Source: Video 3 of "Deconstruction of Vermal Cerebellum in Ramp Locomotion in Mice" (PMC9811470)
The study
The authors put a head-mounted miniature one-photon microscope over the cerebellar vermis (lobule V) of freely moving adult male C57BL/6 mice and record calcium activity of molecular layer interneurons and Purkinje cells while the mice walk on flat ground and up and down a ramp for food.

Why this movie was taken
It appears to belong to the experiment recording both cell types at once, with the calcium indicator GCaMP6s expressed from AAV-CaMKIIα in the superficial vermis. The authors separate the types by shape and size and cite this movie for the interneurons. The file has no informative caption, so the animal, its behaviour and the exact labelling are unsure. Single grey panel, apparently ΔF/F0 (change from the session mean): brighter means calcium signal above the mean, darker below. Acquisition was at 30 Hz; the movie's playback rate, clock and scale are not given. About half of the 700 frames are repeats.

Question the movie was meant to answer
What shape and size are the sources of calcium signal in the field, and where and when do they change?

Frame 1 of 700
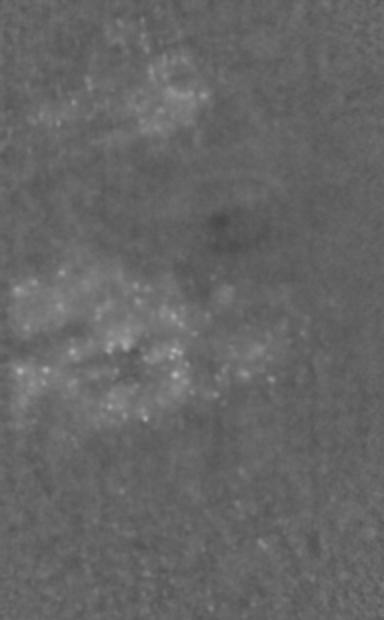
The molecular layer of the cerebellar vermis is a thin sheet where granule-cell parallel fibres excite both Purkinje dendrites and small inhibitory interneurons, the stellate and basket cells, which in turn restrain Purkinje firing. Spikes and synaptic input let calcium into these cells, and GCaMP6s reports it with a decay of roughly a second, so single spikes blur together. In other recordings, interneurons appear as compact round bodies, while climbing-fibre input lights up Purkinje dendrites, flattened in the parasagittal plane, as narrow stripes seen from above. The recording asks which of these shapes become active, and when, in a freely moving mouse.

At this moment many small sources are already above their session mean, mainly in one large patch of tissue and a weaker second one, while most of the field stays near the mean. The sources are compact and round, with no clear stripes, which fits interneuron somata better than Purkinje dendrites, although dendritic or axonal hot spots could look similar. A diffuse glow surrounds them, probably pooled out-of-focus calcium signal from parallel fibres and fine processes. In the paper's companion Video 2, which matches this field in position and timing, bright elongated sources fill the narrow gaps at the centre of the large patch. Those gaps are therefore probably Purkinje-dendrite territory left out of this view by focal plane or filtering, rather than vessels. Every frame here has the same average brightness, so quiet tissue is pushed darker whenever the patches brighten.

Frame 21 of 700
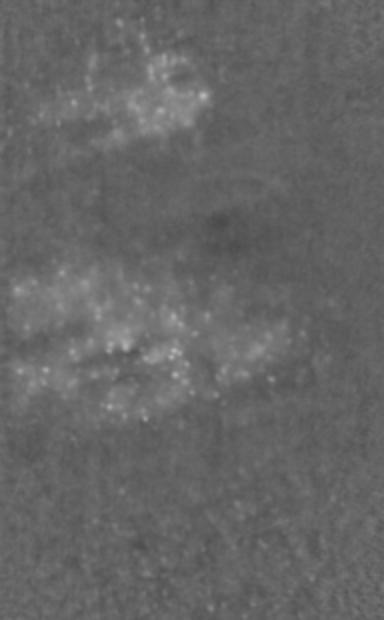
The second, weaker patch of molecular layer is becoming more active, while the large patch holds its raised calcium and parts of it ease slightly, most clearly along its left edge. In the second patch the compact sources and the glow between them brighten together and gradually, and the tissue flanking the large patch on the other side also strengthens a little. Because these regions change differently, a uniform shift in illumination is unlikely, and the sources keep their positions, which argues against sideways brain movement; a small local focus change remains possible.

Neighbouring interneurons probably rise together because they sample overlapping parallel-fibre input; in other work, electrical coupling between them also promotes shared activity. The glow could add parallel-fibre calcium or out-of-focus cells. The persistent brightness of the large patch fits continued firing, though slow GCaMP6s decay could contribute over so short a stretch. Still no parasagittal stripes appear, so nothing here points to Purkinje dendrites.

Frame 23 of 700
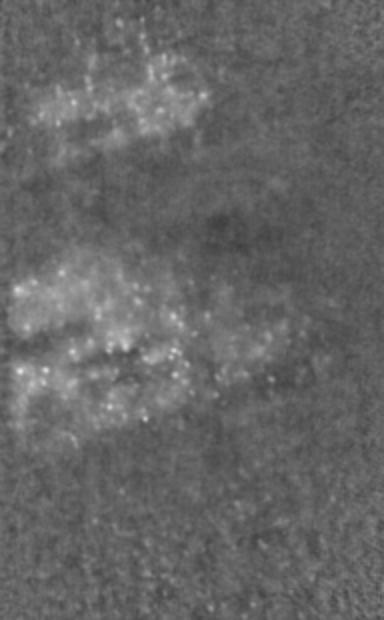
The left part of the large patch, which had been easing, reverses and becomes strongly active, with roughly twice its previous signal, and the left end of the second patch rises even more in proportion. Compact sources there brighten in place along with the glow between them, and the centre of the large patch gains too, while its right flank dips slightly. This could be a shared excitatory volley, probably through parallel fibres, reaching neighbouring interneurons and the fine processes around them. However, the fine fixed texture of the quiet lower field strengthens by about two thirds in the same step, so a frame-wide change in focus or light level contributes. Texture alone cannot explain the strong left-sided excess.

In companion Video 2, elongated sources on the left and in the lower field brighten in this same frame, so the step is not peculiar to this view or to its compression; the two views could still share an artefact. The gaps at the centre of the large patch stay darker than their surroundings, as expected of the stripe territory that Video 2 shows there.

A short, thin arc emerges at the patch's lower margin, perhaps a neurite or a vessel edge; it is too small and curved to indicate a Purkinje dendritic stripe.

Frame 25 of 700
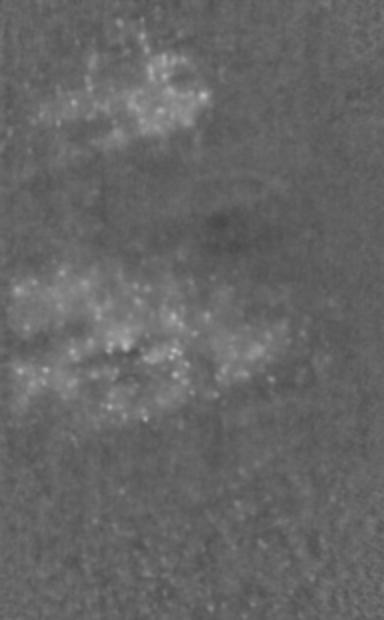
The left part of the large patch and the left end of the second patch both lose most of the rise they had just gained, largely in a single step. The glow between cells falls furthest, while many compact sources dim but remain distinct in place. The right side of the second patch and the right flank of the large patch hold their signal.

This rapid reversal weakens my earlier reading of a parallel-fibre volley. GCaMP6s normally decays over about a second, so a real calcium transient should linger unless the movie is strongly sped up or skips time. A brief focus or background shift along the left side now seems at least as likely, and the thin arc fading with the glow fits a vessel edge or process moving through focus.

The sources that persist through both steps, probably interneuron somata, are the safer evidence of sustained activity. No parasagittal dendritic stripe appears.

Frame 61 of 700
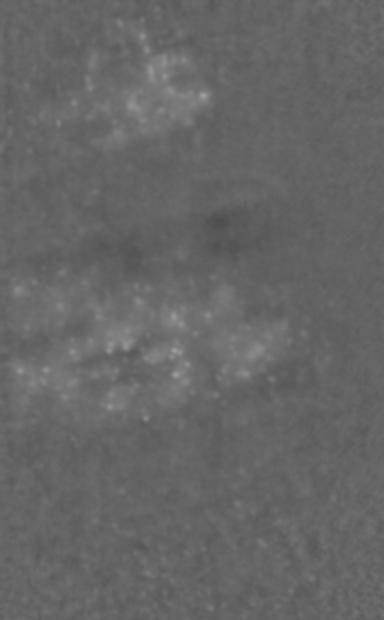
The active patches of molecular layer are quieting. After a brief renewed rise, compact sources and surrounding glow decline together over many frames, most strongly in the large patch's left part and the left arm of the second patch. The large patch's right flank keeps more of its signal, and a small, soft glow above it becomes distinct. Tissue just above the large patch dips below its session mean.

This gradual fall fits GCaMP6s calcium clearing after interneuron firing and parallel-fibre input slacken better than the earlier abrupt steps did. The retained flank suggests input or firing there is easing less. However, faint grain across the quiet lower field fades too, so part of the drop may be the brain returning toward its average focus or position, or compression smoothing.

The surviving sources remain round and fixed, as expected of interneuron somata, and still no dendritic stripe appears. The soft glow is probably out-of-focus cells or neuropil.

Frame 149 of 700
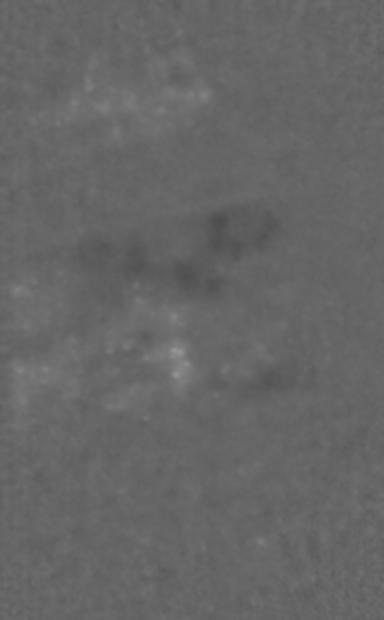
Different groups of interneurons and the neuropil around them now follow different time courses. The large patch's right flank, which had kept its signal longest, falls first, and the soft glow above it disappears. Meanwhile the second patch and the far left of the large patch recover and then fade. A tight cluster beside the central dark gap strengthens late and is the clearest activity left once nearly everything else has dropped.

A single focus or background shift would not easily produce this staggered order, so local differences in parallel-fibre input or firing are more likely. The late cluster's round, fixed sources fit a few neighbouring interneurons driven together, with a halo of neuropil or scattered light. The last broad fall may still include a focus or background change.

Tissue above the large patch and under its right flank sinks further below the session mean. Some of it contains compact dark spots, probably cells that are more active at other times, though increased blood absorption could contribute. No parasagittal dendritic stripe appears.

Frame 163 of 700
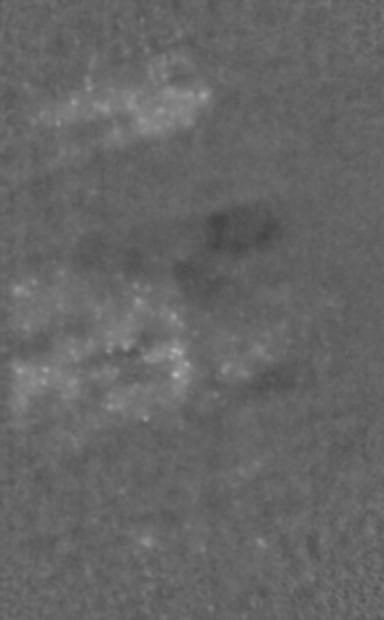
Interneurons and neuropil in both active patches are being recruited again, ending the quiet spell. The second patch rises most on its right side, where compact sources sit in a strong shared glow. In the large patch, activity spreads from the surviving central cluster to sources across the left part and, more weakly, the right flank. The same positions light up as before, so probably the same cells are receiving renewed parallel-fibre drive.

A few isolated round sources in the quiet lower field brighten first, abruptly, then dim while the patches keep rising; the leftmost shows this most clearly. In companion Video 2 of this field, a broad set of long stripes in the lower field brightens in that same step. The round sources may therefore be interneurons responding together with nearby Purkinje dendrites. In other work, climbing-fibre input activates many interneurons through glutamate spillover (PMC7059114), so an olivary volley is one possible shared cause. Residual dendritic signal leaking into this view is another, and could also explain a short, soft streak near them.

The fine fixed texture strengthens across the field at this point, so a focus or light-level change probably sharpens some sources. A uniform gain in brightness would not explain the opposing timing, nor why the dark area above the large patch's right side sinks further below its mean while tissue to its left partly recovers.

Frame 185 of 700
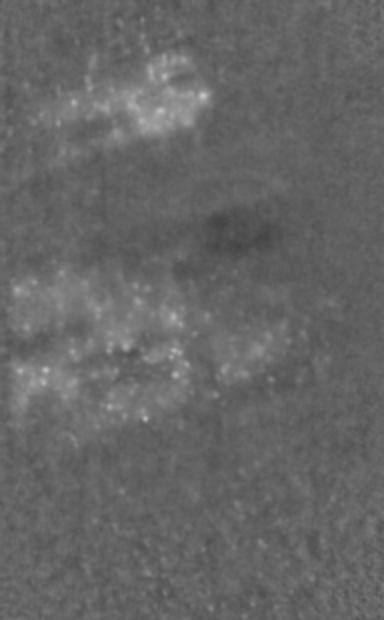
The renewed activity builds, then settles into a sustained, widespread state. In the second patch, interneurons and surrounding neuropil rise early and then nearly level off, with sources now distinct around an oval dark gap above its right end. In companion Video 2 of this field a bright source fills that oval, so it is probably active tissue at another depth or of another shape, perhaps Purkinje dendrite, rather than a vessel. The large patch's right flank joins more slowly. Beneath it, tissue that was below its mean recovers step by step, and compact sources appear there, which supports the earlier guess that those dark spots were cells in a less active phase.

This staggered recruitment fits parallel-fibre drive reaching local groups at different times, with continued firing and slow GCaMP6s decay holding the signal up. The isolated lower-field sources fade meanwhile, the leftmost most clearly, and the lower-field stripes in Video 2 fade with them, so a general gain in brightness is unlikely.

The thin arc returns early and stays in place, more like a fixed process or vessel edge than something drifting by, though sharper focus may help reveal it. The darkest area above the large patch largely persists, and no parasagittal dendritic stripe appears in this view.

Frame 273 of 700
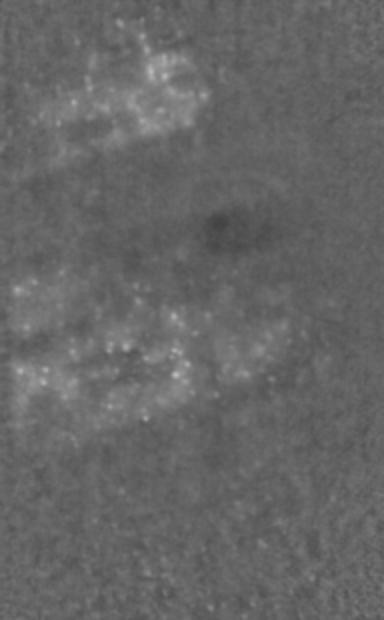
Interneurons and neuropil in the second patch go through a deep lull and then a partial recovery, while most of the large patch dips only modestly. The second patch's right-hand core stays strong at first, loses more than half its signal by about frame 250, then regains part of it. In the large patch the group above the central gap eases by about a quarter, and the lower far left nearly holds. This difference is better explained by a local loss of parallel-fibre drive to the second patch than by one frame-wide change, although the fine fixed texture weakens and returns too, so focus or light level contributes. The dark area above the large patch shallows and deepens over the same stretch.

The recovery is also selective. The cluster at the right rim of the central gap ends stronger than it began, but the large patch's upper middle falls to its mean, as if that group's input has slackened. In the second patch, the right-hand core stays below its earlier level, while a beaded row running up from the oval gap becomes stronger than before. The row may be neighbouring interneurons along a vessel, or a varicose process; it is too short and irregular to identify as a Purkinje dendritic stripe.

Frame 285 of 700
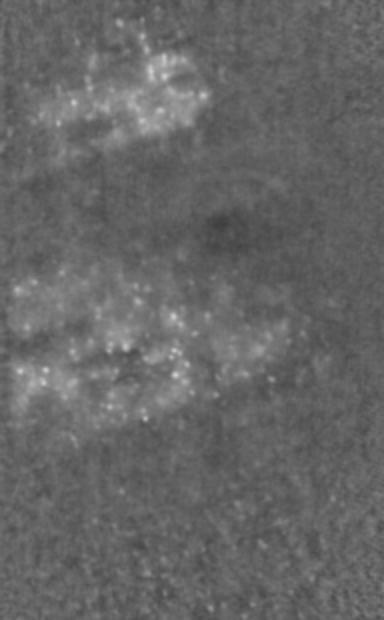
Interneurons and neuropil in both patches begin a strong new rise. In the large patch the upper middle, the group that lagged in the last recovery, now catches up: after little change at first, its shared glow climbs from the mean over several steps, and compact sources above the central dark gap and toward the left brighten in place. The right flank strengthens too. The lag was therefore temporary, probably a pause in local parallel-fibre drive rather than a lasting drop-out. In the second patch the right-hand core and the left arm each gain about half again.

The fine fixed texture of the quiet lower field grows by about a third over the same frames, so a frame-wide change in focus or light level is part of this rise. It is not all of it, because the upper middle gains far more than that. The core of the dark area above the patch hardly changes, while its left border comes up to the mean as the upper middle spreads toward it.

The central gap stays dark amid rising glow, as the stripe-shaped territory seen there in companion Video 2 would. The active sources remain round, interneuron-like bodies, with no parasagittal dendritic stripe in this view.

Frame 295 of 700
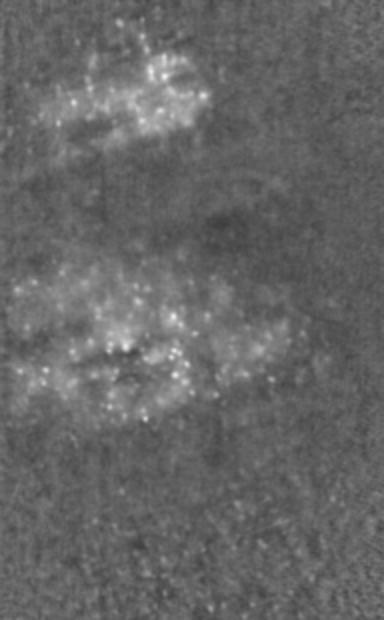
Interneurons and neuropil in the second patch and the centre of the large patch keep rising steeply, while the large patch's lower far left falls. Signal just above the central gap grows by more than half, the upper middle group nearly doubles, and the soft glow above the right flank doubles too. The second patch's right-hand core and its rim each gain about a third, so it takes full part in the rise. The upper far left holds level, and the lower far left loses about a fifth, mainly as glow, with its compact sources still visible in place.

The fixed texture across the quiet field strengthens by about a fifth, so a frame-wide focus or light-level change contributes. Opposite changes within one patch still need a local cause. They fit parallel-fibre drive easing for one group while it builds for its neighbours, though a slight tilt in focus could contribute. Because the far-left loss is mostly diffuse, it probably reflects neuropil or out-of-focus cells more than the resolved somata falling silent. The thin arc nearby also fades, in keeping with either less local signal or a focus change. The dark area above the patch keeps its depth, and no parasagittal dendritic stripe appears in this view.

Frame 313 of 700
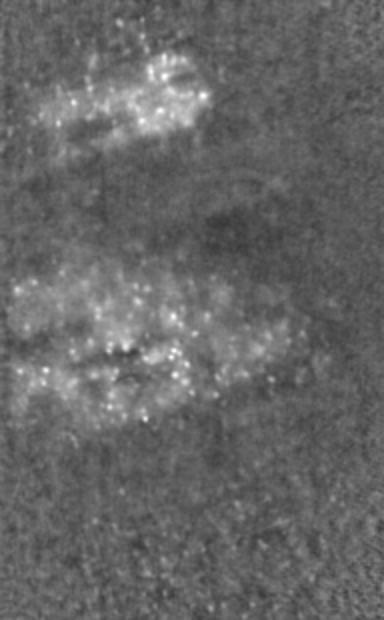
Interneurons and neuropil in the second patch climb strongly, and those at the far left of the large patch regain activity, so the far-left drop in the last note was brief. The second patch's right-hand core and rim each gain more than a third. Compact sources along the large patch's far-left edge, above and below the dark gap that enters there, brighten in place and gain as much. The group above the central gap roughly holds its level, the right flank eases slightly, and the beaded row above the second patch weakens.

The fixed texture of the quiet field grows by about a quarter, and the left gap and the dark area above the patch deepen as the bright tissue gains, so part of the rise is shared by the whole frame. A focus or light-level change would do this, and because every frame has the same average, brighter patches also push quiet tissue down. The groups that stay level or fall against this trend are the better evidence of local differences. Renewed parallel-fibre drive to the far left and to the second patch, with the central group near a plateau, could explain them.

The same round, fixed sources remain active, consistent with continued interneuron firing, and no parasagittal dendritic stripe appears in this view.

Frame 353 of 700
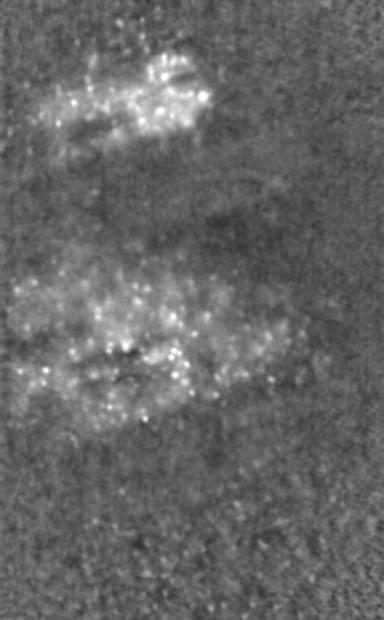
Interneurons and neuropil rise further, to their strongest signal so far. The second patch leads: its right-hand core gains about a quarter more, and the round source on its right rim about two fifths. The cluster at the right rim of the large patch's central gap, the group above that gap and the right flank also strengthen. The far left does not follow; its upper part holds level and its lower part eases a little, with compact sources still visible in place.

Parallel-fibre drive may still be building for most groups while it has levelled off at the far left. In other work, locomotion brings a widespread increase in granule-cell and interneuron activity in this part of the vermis (PMC3411825), but the behaviour here is unknown. The fixed texture of the quiet field also grows, by about a sixth, and the dark area above the large patch deepens slightly. The frame-wide part of the rise, from focus, light level or the fixed frame average, therefore cannot be separated cleanly from firing. Because GCaMP6s blurs spikes together, the signal cannot distinguish steady firing from frequent bursts. No parasagittal dendritic stripe appears in this view.

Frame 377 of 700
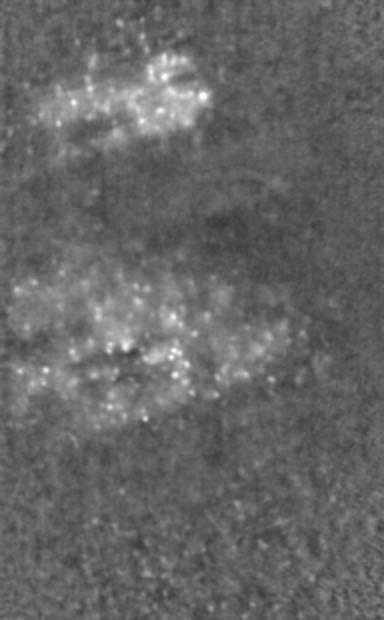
Interneurons and neuropil pass their peak and begin to fall. Signal stays at its height for the first few frames, then by the end the second patch's core has lost about a fifth. The right-rim cluster, the group above the central gap and the lower far left also fall by roughly a sixth. The right flank is the exception, holding or rising slightly. Compact sources stay in place and mostly keep their rank in brightness, so no group is selectively silenced.

Most of the fall is shared. The fixed texture of the quiet lower field weakens by about a sixth and the dark area above the large patch shallows, so bright and dark tissue drift toward the mean together. A frame-wide change in focus or light level explains that directly. A widespread easing of parallel-fibre drive would also lower the patches, and would let the dark area rise because each frame's average is fixed, but it would not obviously weaken the texture of tissue without resolved cells. Probably both contribute.

Slow GCaMP6s decay could smooth such a decline, but repeated frames hide how much real time it takes. No parasagittal dendritic stripe appears in this view.

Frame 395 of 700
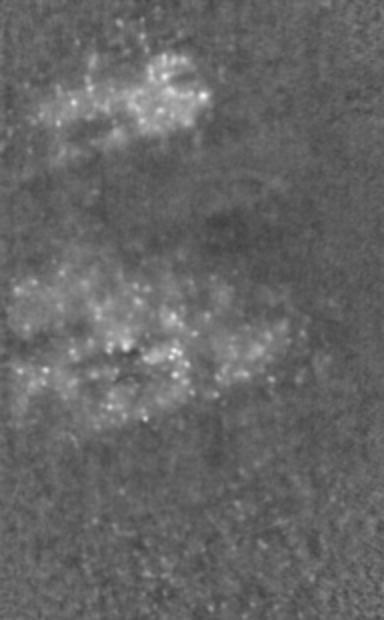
Interneurons and neuropil keep fading together, and substantially. The second patch's right-hand core and rim lose about a quarter of their remaining signal, and the sources around the central gap about a fifth. The far left and the right flank lose least, so the balance of activity drifts slightly toward them. Compact sources keep their positions, and no group is silenced.

The dark area above the large patch shallows and the fixed texture of the quiet lower field weakens by almost a fifth. Active and quiet tissue fading toward the mean together again points to a frame-wide part, such as focus or light level. The unequal losses suggest that parallel-fibre drive may also be slackening, more for the second patch than for the far left. Slow GCaMP6s decay would smooth either kind of fall. No parasagittal dendritic stripe appears in this view.

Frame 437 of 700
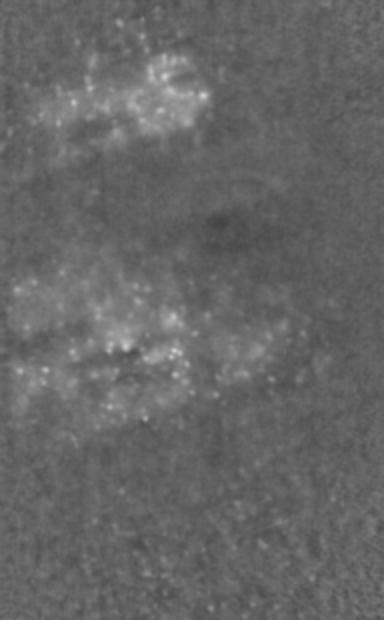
Interneurons and neuropil continue to decline, with one brief partial recovery on the way, and different groups are affected unequally. The large patch's right flank loses about half its signal, and the soft glow just above it nearly disappears. The second patch's core and the far left fall by about a fifth, and the cluster at the right rim of the central gap by about a third. The group above the central gap dips, flares briefly near frame 430, then returns almost to where it started. Compact sources weaken but stay in place.

The fixed texture of the quiet lower field also fades by about a quarter, and the dark area above the large patch shallows slightly, so much of the decline is shared and may include a focus or light-level change. The right flank's much larger loss, set against the nearly level group above the central gap, is the better evidence of a local effect. Slackening parallel-fibre drive on that side would explain it, though a local background shift could contribute. No parasagittal dendritic stripe appears in this view.

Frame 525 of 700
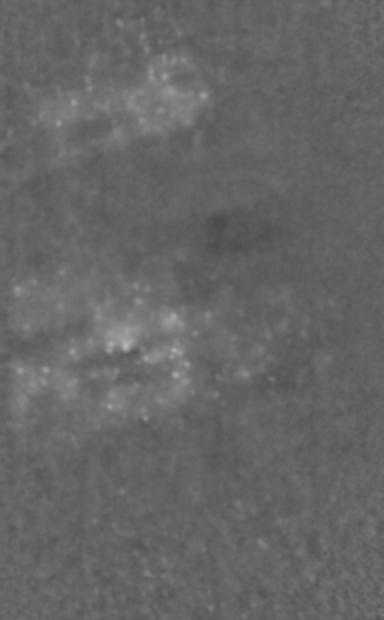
Interneurons and neuropil first recover part of their signal, then decline and drop sharply. The second patch and the right flank rebound early, but the second patch is already falling while the groups above and at the right rim of the central gap keep strengthening to about frame 500. Opposite changes like these are hard to produce with one frame-wide shift, so parallel-fibre drive is probably moving from the second patch toward the centre of the large patch. After that nearly everything dims, most of all the right flank, which reaches its mean, and the second patch's right-hand core. The group above the central gap and the far left keep more signal.

The fixed texture of the quiet lower field strengthens and then falls by more than a third, so a focus or light-level change probably exaggerates the final drop. The dark area above shallows with it, while the soft glow above the right flank sinks just below its mean. Local drive has probably slackened on the right first, letting interneuron and neuropil calcium decay there, though a background shift or increased blood absorption could contribute. The surviving round sources stay fixed, and no parasagittal dendritic stripe appears in this view.

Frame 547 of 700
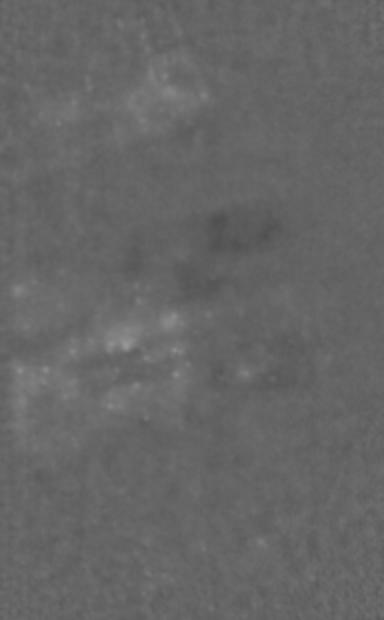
Interneurons and neuropil keep quieting, and the decline spreads from the right side to both patches. It proceeds in small steps rather than one drop: the second patch's left arm fades almost to the mean and its core keeps only a weak glow, while the large patch's right flank is reduced to one soft source. The clusters above the central gap and the far-left edge hold out longest, much as the central cluster did in the earlier quiet spell.

This graded fall fits slackening parallel-fibre drive, with GCaMP6s calcium clearing as firing drops. Grain in the lower field smooths away too, so compression or focus probably removes some sharpness. Yet tissue between the large patch and the dark area above it, and around the surviving flank source, sinks further below its mean, which simple contrast loss would not cause. Lower activity there is likely, though blood absorption or a background shift could contribute. The remaining sources stay round and fixed, with no parasagittal dendritic stripe.

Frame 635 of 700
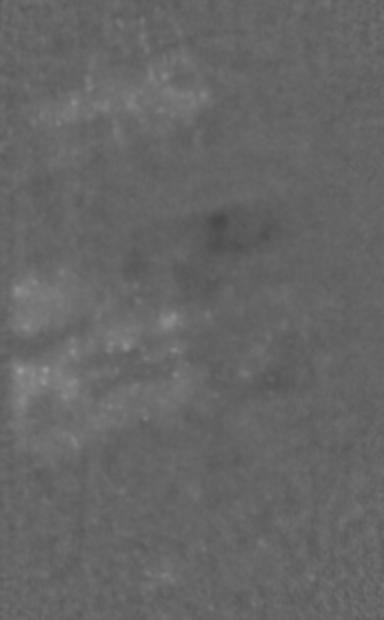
Interneurons and neuropil sink to a second quiet trough near frame 590, the weakest point so far, then the balance of activity shifts left as they recover. In the trough, the far-left sources fade almost to the mean; only the cluster above the central gap and a soft glow in the second patch's core survive clearly. Tissue above the large patch and under its right flank lies below the mean, with compact dark spots again visible there.

Recovery begins around the central cluster and far left while the second patch's core glow stays weak and loses its soft spread. The far-left sources and glow on both sides of the left gap then strengthen most, regaining more than they had when the interval began, and the second patch's left arm follows more modestly. The central cluster eases slightly, the second patch's core barely recovers, and the right flank's soft source stays weak.

The fixed texture returns in the same step as the first recovery, which suggests that focus or light level sharpens the sources. The staggered, opposing order still fits parallel-fibre drive reaching local groups separately. The same round positions reactivate, probably the same interneurons, without any parasagittal dendritic stripe in this view.

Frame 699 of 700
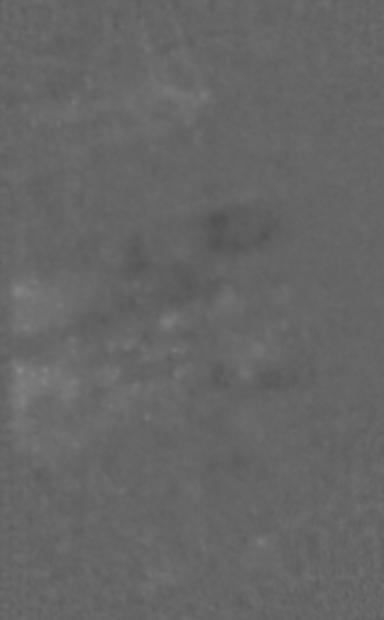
Interneurons and neuropil go through one more, weak, staggered round of activity, then subside toward a third quiet spell. The far left of the large patch is already near its peak for this round and eases after a brief sharpening, while the second patch's right-hand core roughly doubles and its beaded row climbs a little, both remaining far below their strongest earlier signal. The right flank joins later, as soft glow that rises just above its mean. This order again fits parallel-fibre drive reaching local groups separately.

The second patch then falls almost to the mean, leaving mainly its right rim, while the far left and the source above the right end of the central gap retain more signal. The dark area above the large patch keeps most of its depth and compact dark spots remain under the right flank even as texture and sharpness fade, so focus cannot explain the whole pattern.

An isolated round source in the lower field brightens and partly persists. In companion Video 2 of this field, long stripes nearby are bright over these frames, so the source may be an interneuron sharing input with neighbouring Purkinje dendrites. Faint thin lines above the second patch look more like vessel edges or fine processes than identifiable Purkinje dendritic stripes.

